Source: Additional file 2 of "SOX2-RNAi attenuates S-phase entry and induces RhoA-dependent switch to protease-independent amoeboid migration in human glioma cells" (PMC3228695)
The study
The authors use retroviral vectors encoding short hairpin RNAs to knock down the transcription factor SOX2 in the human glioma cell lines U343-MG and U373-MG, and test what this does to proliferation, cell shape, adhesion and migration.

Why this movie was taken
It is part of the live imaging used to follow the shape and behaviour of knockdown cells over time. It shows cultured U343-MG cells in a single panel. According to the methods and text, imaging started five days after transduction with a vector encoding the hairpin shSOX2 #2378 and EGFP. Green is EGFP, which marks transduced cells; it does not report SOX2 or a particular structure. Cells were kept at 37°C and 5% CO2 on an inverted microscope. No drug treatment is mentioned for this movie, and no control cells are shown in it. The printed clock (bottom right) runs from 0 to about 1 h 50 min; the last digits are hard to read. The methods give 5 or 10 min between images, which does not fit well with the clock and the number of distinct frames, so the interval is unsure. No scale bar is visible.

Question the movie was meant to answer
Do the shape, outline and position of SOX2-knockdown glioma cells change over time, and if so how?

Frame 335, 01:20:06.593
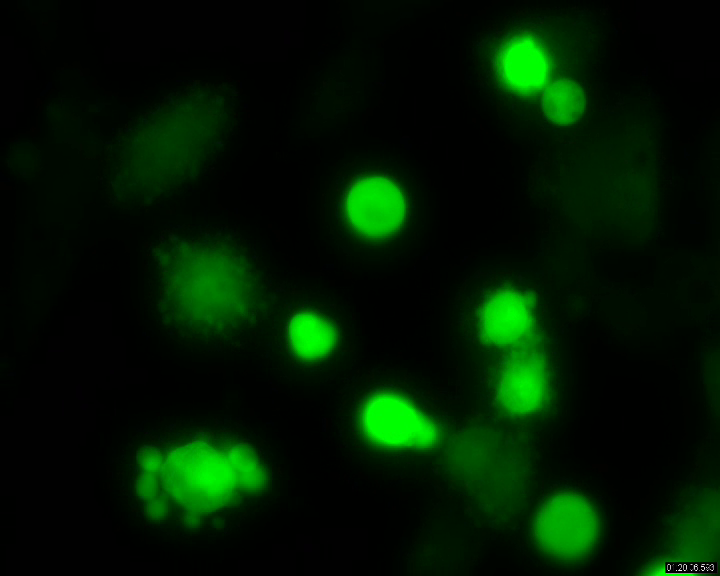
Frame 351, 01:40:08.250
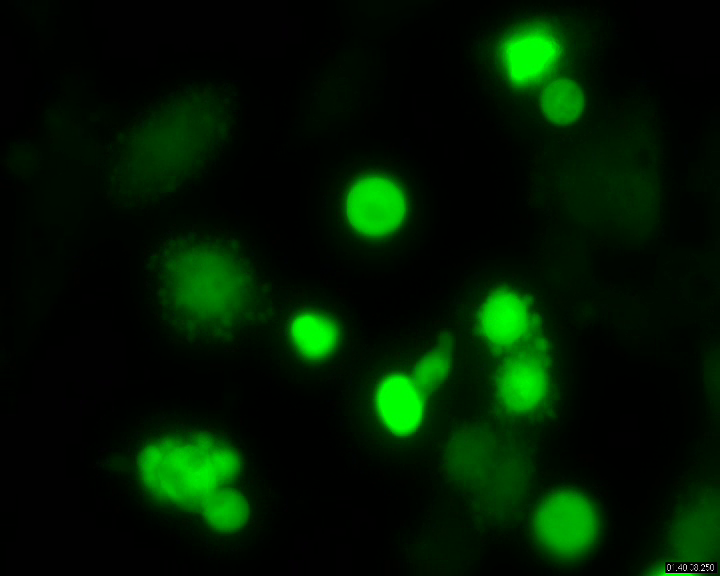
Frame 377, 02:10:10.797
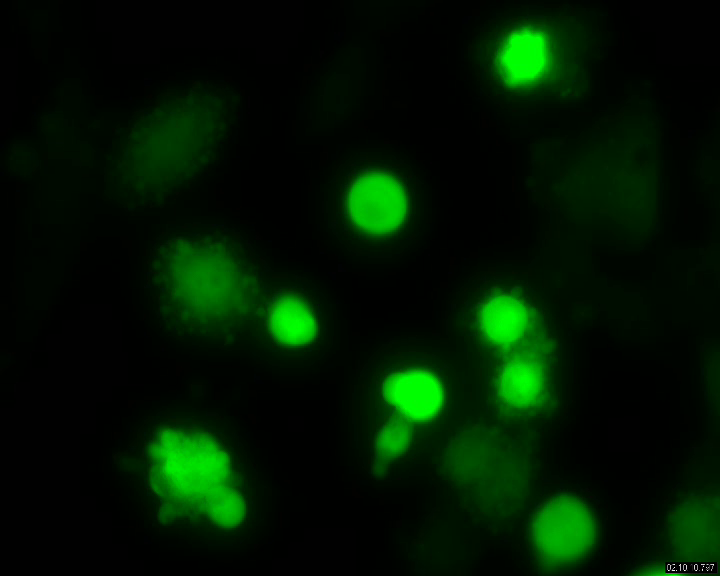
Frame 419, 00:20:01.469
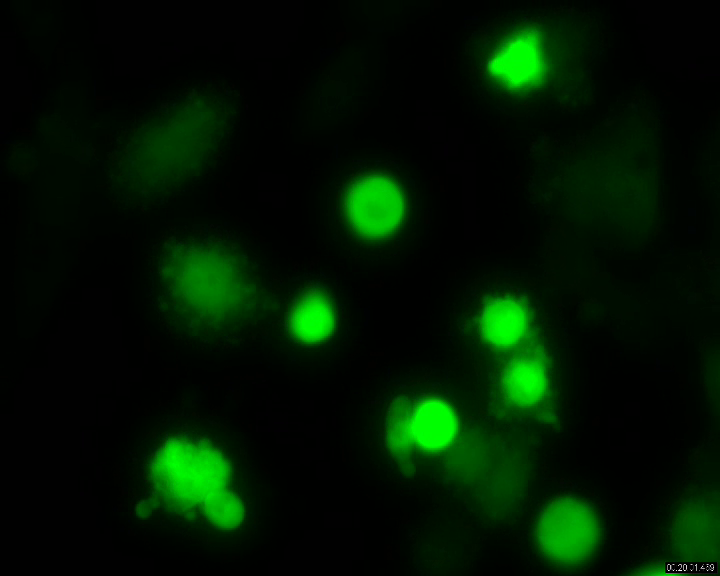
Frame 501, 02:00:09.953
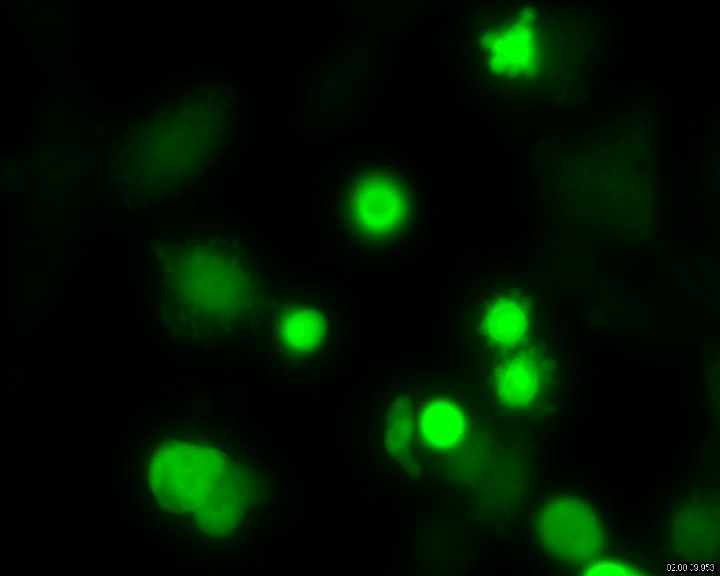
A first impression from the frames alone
Three unrelated cells converge on one layout: a bright body shifting away from a paler part that stays in place. Seen: late in the movie the upper-central body moves off a knob that hardly shifts, the compact sphere sits apart from a pale body that keeps its place, and the formerly elongated cell gathers into a thick round end while a pale flap stays where its far side was. The notes treat these as three separate stories. Inference: after rounding, a thin, still-attached remnant may anchor each cell while the poorly attached, EGFP-rich body slides, rolls or pulls away. That would be residual local adhesion rather than general loss, and might split a cell into a body and a remnant. Thinness alone can explain the paler EGFP.

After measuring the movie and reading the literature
Glioma cell tips off a small, still knob
At the end of the movie 3 of 13 visible SOX2-knockdown glioma cells show a bright body beside a nearly still, paler part, but they arrive there by three different routes, and only 1 of the 13 looks like a round body tipping off a small held spot, a layout close to the rear pole already described for blebbing cancer cells.

Untested first: no adhesion, membrane or nuclear marker, no z-stack and no control-hairpin movie exists for these cells, so whether the pale parts are attached, and whether SOX2 matters, cannot be judged.

Three of 13 cells end this movie with a bright mass beside a paler part. The likeness is in the final picture; the routes differ.

The movie lasts about 12 hours in five joined clips, with negligible drift.

The upper-central sphere is the strongest case, and the only one of its kind among the 13. Inside its blurred outline a sharp ring shrinks from radius 23 to 13 pixels around a steady centre, while the whole outline keeps its area. The body then tips away and a knob remains. Over the next 70 minutes the knob's tip moves about 9 pixels and the body about 32. A contact reduced to one spot would do this. So might a change of height or focus: the ring fit fails just before the tipping, and this cell loses more signal than most others.

The compact sphere is weak. Its companion keeps its place late, but the sphere's net shift, about 11 pixels, is close to its largest single step of 13, and no bridge can be told from glare. Earlier the pale part swung widely around the sphere.

The formerly elongated cell shows content moving from one end to the other: the left dims from 81 to 43, the right brightens from 56 to 107. Its pale part is the old main body.

The observation is thus partly confirmed, and a common anchor in all three is unlikely (0.1).

Of three other movies, one resembles the sphere: in Additional file 3 the knob moves 17 pixels while the body moves about 100, but over a longer span the knob moves 50, and drift there cannot be tested. In Additional file 4 the pale end changes sides. Under ROCK inhibitor none was seen.

The paper appears to show earlier phases of two of these cells (Fig 6c,d) and stains a single ezrin and CD44 pole on fixed cells. A control cell in brain tissue also has a round body with a tail. Ezrin-rich rear structures in rounded cancer cells are known (PMC5423224). What remains new is one live sequence, shrinking disc then tipping, worth testing with interference reflection and a live ezrin or CD44 marker.

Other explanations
1. One shared mechanism of residual adhesion in all three cells (first reader): 0.1. For: late pale edges nearly still in 3 of 3. Against: B's companion moved tens of pixels per step before 371, B's late body shift is near jitter, C's pale part is the former bright body.
2. Worm-like contraction or big-bleb formation without any special anchor: 0.35 for A and S3, 0.7 for C. For: worm-like movement is reported in the paper, and S4 swaps ends; S3's tip is not fully fixed. Against for A: tip held about 70 min.
3. B's companion is another cell or a dead fragment: 0.4. For: no bridge distinguishable from glare, pale ring-like spot inside. Against: lobes on the bright cell earlier.
4. B has split into a body and an anucleate piece: 0.25. For: valley falls from 159/206 at 415 to 43/128 at 597. Against: thin tether not excluded, no nuclear dye.
5. Focus or height change explains the shrinking disc in A rather than shrinking contact: 0.35. For: halo and brightness change. Against: the whole outline keeps its area, and a knob later appears at about the same place.
6. Drift or splice artefact in the main movie: 0.03; shift at most 0.2 px per step.
7. Dying cells: 0.15; the paper reports no rise in sub-G1 cells or cleaved caspase 3, but not for these cells.

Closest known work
Nearest opened: PMC5423224 (review, passages opened): rounded-amoeboid cancer cells bleb everywhere except at an ezrin-rich uropod-like structure at the rear that sets polarity, citing Lorentzen 2011 (the original was not found in the search and not opened). Same: round contractile body with one distinct rear pole. Differs: other cells, matrix instead of a dish, and here no ezrin was imaged live.
PMC3228695 (source, opened): same cells, rounding, single ezrin/CD44 pole in fixed cells; does not describe the pole staying while the body leaves.
PMC9337749 (passages opened): ezrin at the rear of bleb-driven cells.
PMC13364714 (passages opened): CD44 toward the rear of leader blebs; differs in confinement.
PMC4328143 (not opened; abstract opening in search): stable-bleb cells.
Left as new: only the live sequence of a shrinking sharp disc followed by tipping, in 1 cell, with a looser likeness in the S3 cell. Not found in title and abstract searches, which do not cover full texts or films.

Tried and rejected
Template tracking of A's knob slid onto the neck; replaced by outline tip. Ring fit in A fails at 547-563. Template tracking of B's companion failed backwards from 465; replaced by masked segmentation, which merges with a neighbouring dim cell in many frames. First edge rows for C were too low; redone at rows 478-500. Region-wide sharpness did not locate the focal plane. Drift in S3 untestable. EGFP ratio as thickness dropped because of saturation. Earlier draft called B's 14-21 px body shift clear and set the novel case at 0.3; the jitter, glare and S3 checks lowered both.

